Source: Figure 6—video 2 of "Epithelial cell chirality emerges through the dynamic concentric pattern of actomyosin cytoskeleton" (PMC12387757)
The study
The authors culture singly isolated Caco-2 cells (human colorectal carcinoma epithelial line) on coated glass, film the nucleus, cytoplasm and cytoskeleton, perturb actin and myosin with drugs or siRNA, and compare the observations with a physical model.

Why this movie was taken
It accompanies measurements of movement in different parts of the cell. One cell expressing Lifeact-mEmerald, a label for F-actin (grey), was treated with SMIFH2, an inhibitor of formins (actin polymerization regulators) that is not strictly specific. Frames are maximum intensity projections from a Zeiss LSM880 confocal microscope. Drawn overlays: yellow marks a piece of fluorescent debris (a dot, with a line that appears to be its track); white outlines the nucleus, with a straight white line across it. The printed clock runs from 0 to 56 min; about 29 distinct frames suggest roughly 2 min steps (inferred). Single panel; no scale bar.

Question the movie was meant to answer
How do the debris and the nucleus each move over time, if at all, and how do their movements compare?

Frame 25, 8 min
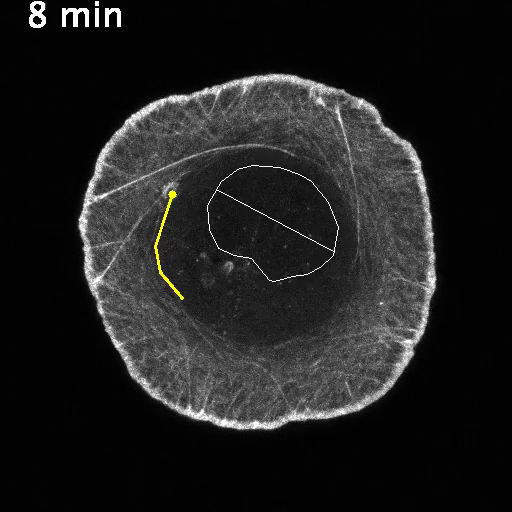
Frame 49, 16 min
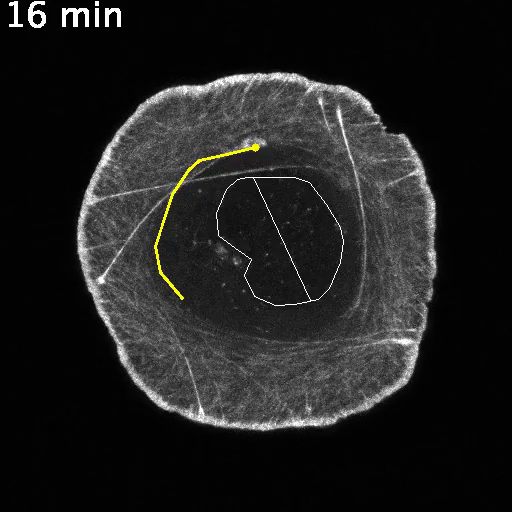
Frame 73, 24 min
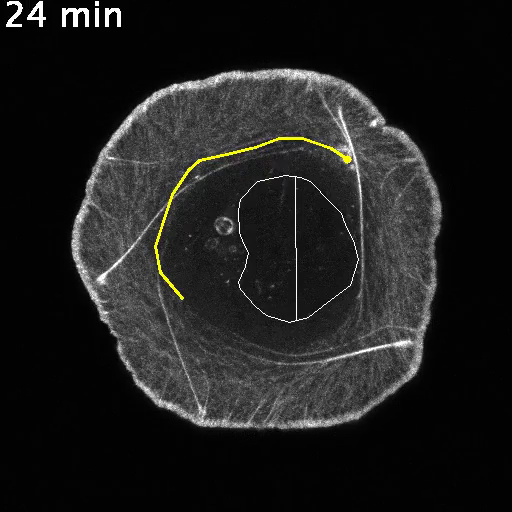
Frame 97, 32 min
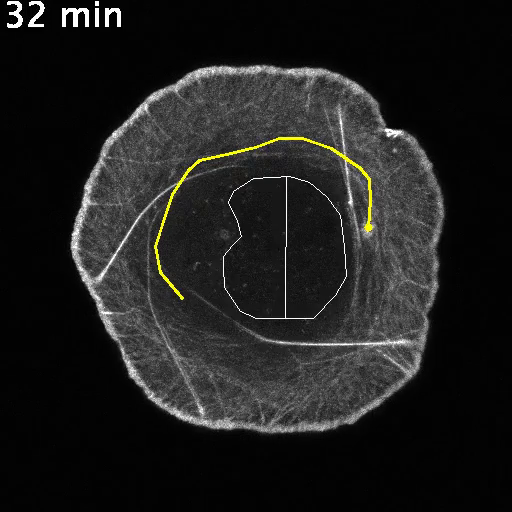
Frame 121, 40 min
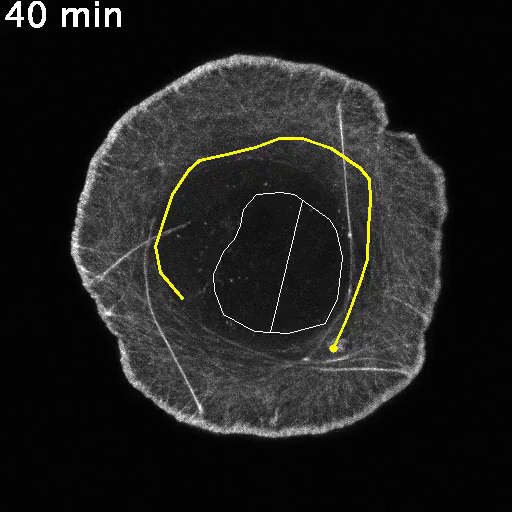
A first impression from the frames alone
The debris slows at three long bundles, suggesting that anchored bundles are local brakes on the flow. The debris steps shrink to about half or less of their faster values at three places: 10-12 min at the upper-left bundle, 22-28 min at the upper-right bundle, and 40-44 min at the lower-right bundle and its detached fragment. Between these it speeds up. The notes mention the first two separately but not the repeat. It speeds up when passing the lower-left bundle at 52-56 min, a counterexample, and that same region was also fast on the first pass (0-2 min), so speed may depend on position. Inference: bundles tied to fixed adhesions may locally resist the moving cortex, or the debris may be catching on them at the same height.

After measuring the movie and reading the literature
Drifting debris slows at three spots in one cell
In one cell, a speck carried around by the moving actin ring slows to about half speed at three places where long actin bundles meet its path, but it passes other bundles at full speed, and the movie cannot tell whether the bundles, the shape of the ring or chance causes the slowing.

First, what is missing: whether the actin ring itself slows at bundles when no speck is present could not be measured. At 2 min steps image correlation does not follow the ring reliably. Everything below rests on one speck making one lap in one cell.

The speck rides near the inner side of the dorsal actin ring at about 404 degrees per hour, matching the paper. Its speed is uneven. By the authors' hand-placed dot, 5 of 28 steps are below 60% of the median, at 10-12, 24-28 and 40-44 min. Re-measured from the fluorescent patch, 4 of 28 are, in the second and third episodes only; the first is milder, and 22-24 min is not slow.

A long bundle lies at or beside the speck in 3 of 3 episodes, and no slow step occurs without one (0 of 16). Yet 7 or 8 of 12 contact steps are not slow, including the two fastest of the movie at the lower-left bundle, and the contact average is not significantly lower (p = 0.29 by dot, 0.11 by patch). I marked contact by eye knowing the speeds. Bundle contact therefore accompanies slowing here but is not enough to cause it.

The speck is also slower farther from the cell centre (rho -0.57 by dot, -0.54 by patch; p = 0.036), and published velocity profiles fall outside the ring's peak. This is my leading account at only about 40%. It weakens when the three episodes are left out (rho about -0.3, not significant), leaves the first episode unexplained, and some far-out steps are fast. I first read the ring debris of Figure 6 video 3 as replicating it; resampling shows that it does not do so reliably (rho -0.22 to -0.65, none significant).

The accounts may not be separate. In a fixed SMIFH2 cell the ring is polygonal with vinculin-tipped bundles at several corners, so anchored bundles may pull the ring outward. Against a simple brake, the paper says that inner bundle ends move passively with the flow. At the third place a broken, drifting bundle fragment slows together with the speck (one pair of steps), which hints at slower local flow rather than the speck snagging. In Video 6 a weak slower trend at bundles (rho about -0.2, inner bands only) could be bias from static bundles.

Adhesions blocking actin flow are known at the leading edge (PMC2535565). The slowing of this speck is seen; its cause is untested. Many beads of known height, passing bundles and bundle-free arcs at equal radius, would decide.

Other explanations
1. Anchored bundles are local brakes (about 28%). For: 3 of 3 episodes have a bundle at the debris; all 5 (dot) or 4 (patch) slow steps are contact steps. In a fixed SMIFH2 cell the ring is polygonal with vinculin-tipped radial fibres at several corners (1 cell shown), so bundles and corners may be one mechanical thing. In Video 6 (1 cell) brighter bundle windows move slightly slower in the inner bands (rho -0.20, -0.16), not further out (-0.09, +0.02); windows overlap and static bundles bias PIV to zero. Against: mean contact step 24.3 against 28.1 px, p = 0.29 by dot; 23.6 against 29.6, p = 0.11 by patch; fastest steps at a bundle; the paper says inner bundle ends move passively with the flow. Contact was marked by eye, by me, after seeing the speeds.
2. The debris alone catches on bundles (about 15%). For: the upper-right bundle's inner part (rows 200-240) seems to shift 12-19 px inward at 22-28 min as the debris crosses it, with rows 120-140 fixed. Against: ridge readings jump between fibres; passive sweeping would do the same; the freed fragment also slows; height is lost in projection.
3. Chance, autocorrelation or hand-marking (about 17%). Lag-1 autocorrelation of steps is 0.36 and the effect is n = 1 lap; but episodes 2 and 3 survive re-measurement.

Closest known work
PMC2535565 (opened) is the nearest: nascent focal adhesions locally block lamellipodial retrograde flow. Same: adhesion-linked structures slow passing actin. Different: inward edge flow in fibroblasts and melanoma cells, measured with adhesion markers.
PMC12387757 (source, opened): mean debris speed and passive sweeping of anchored bundles; no local slowing.
PMC8553091, PMC9922260, PMC6432717: abstracts only, not opened; no matching result in the abstracts.
Left as new: only the description that one speck on a rotating dorsal ring slowed at 3 places (2 firmly) in one cell.

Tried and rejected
Polar-window PIV of the main movie: correlates with known debris steps (rho 0.71) but many single windows are wrong and off-debris shifts cluster near 0-5 degrees. Patch NCC often failed. Automatic bundle segmentation missed most bundles, so its step-distance correlations (rho -0.50 mean distance, -0.28 minimum; the sign is opposite to braking) are discarded. Ring-edge depth noisy. Turning angle does not explain speed (rho -0.23, p = 0.25). Replication of the radius relation in video 3 withdrawn. First Video 6 PIV script returned nothing, replaced by; the Video 6 kymograph gave no clean speeds.

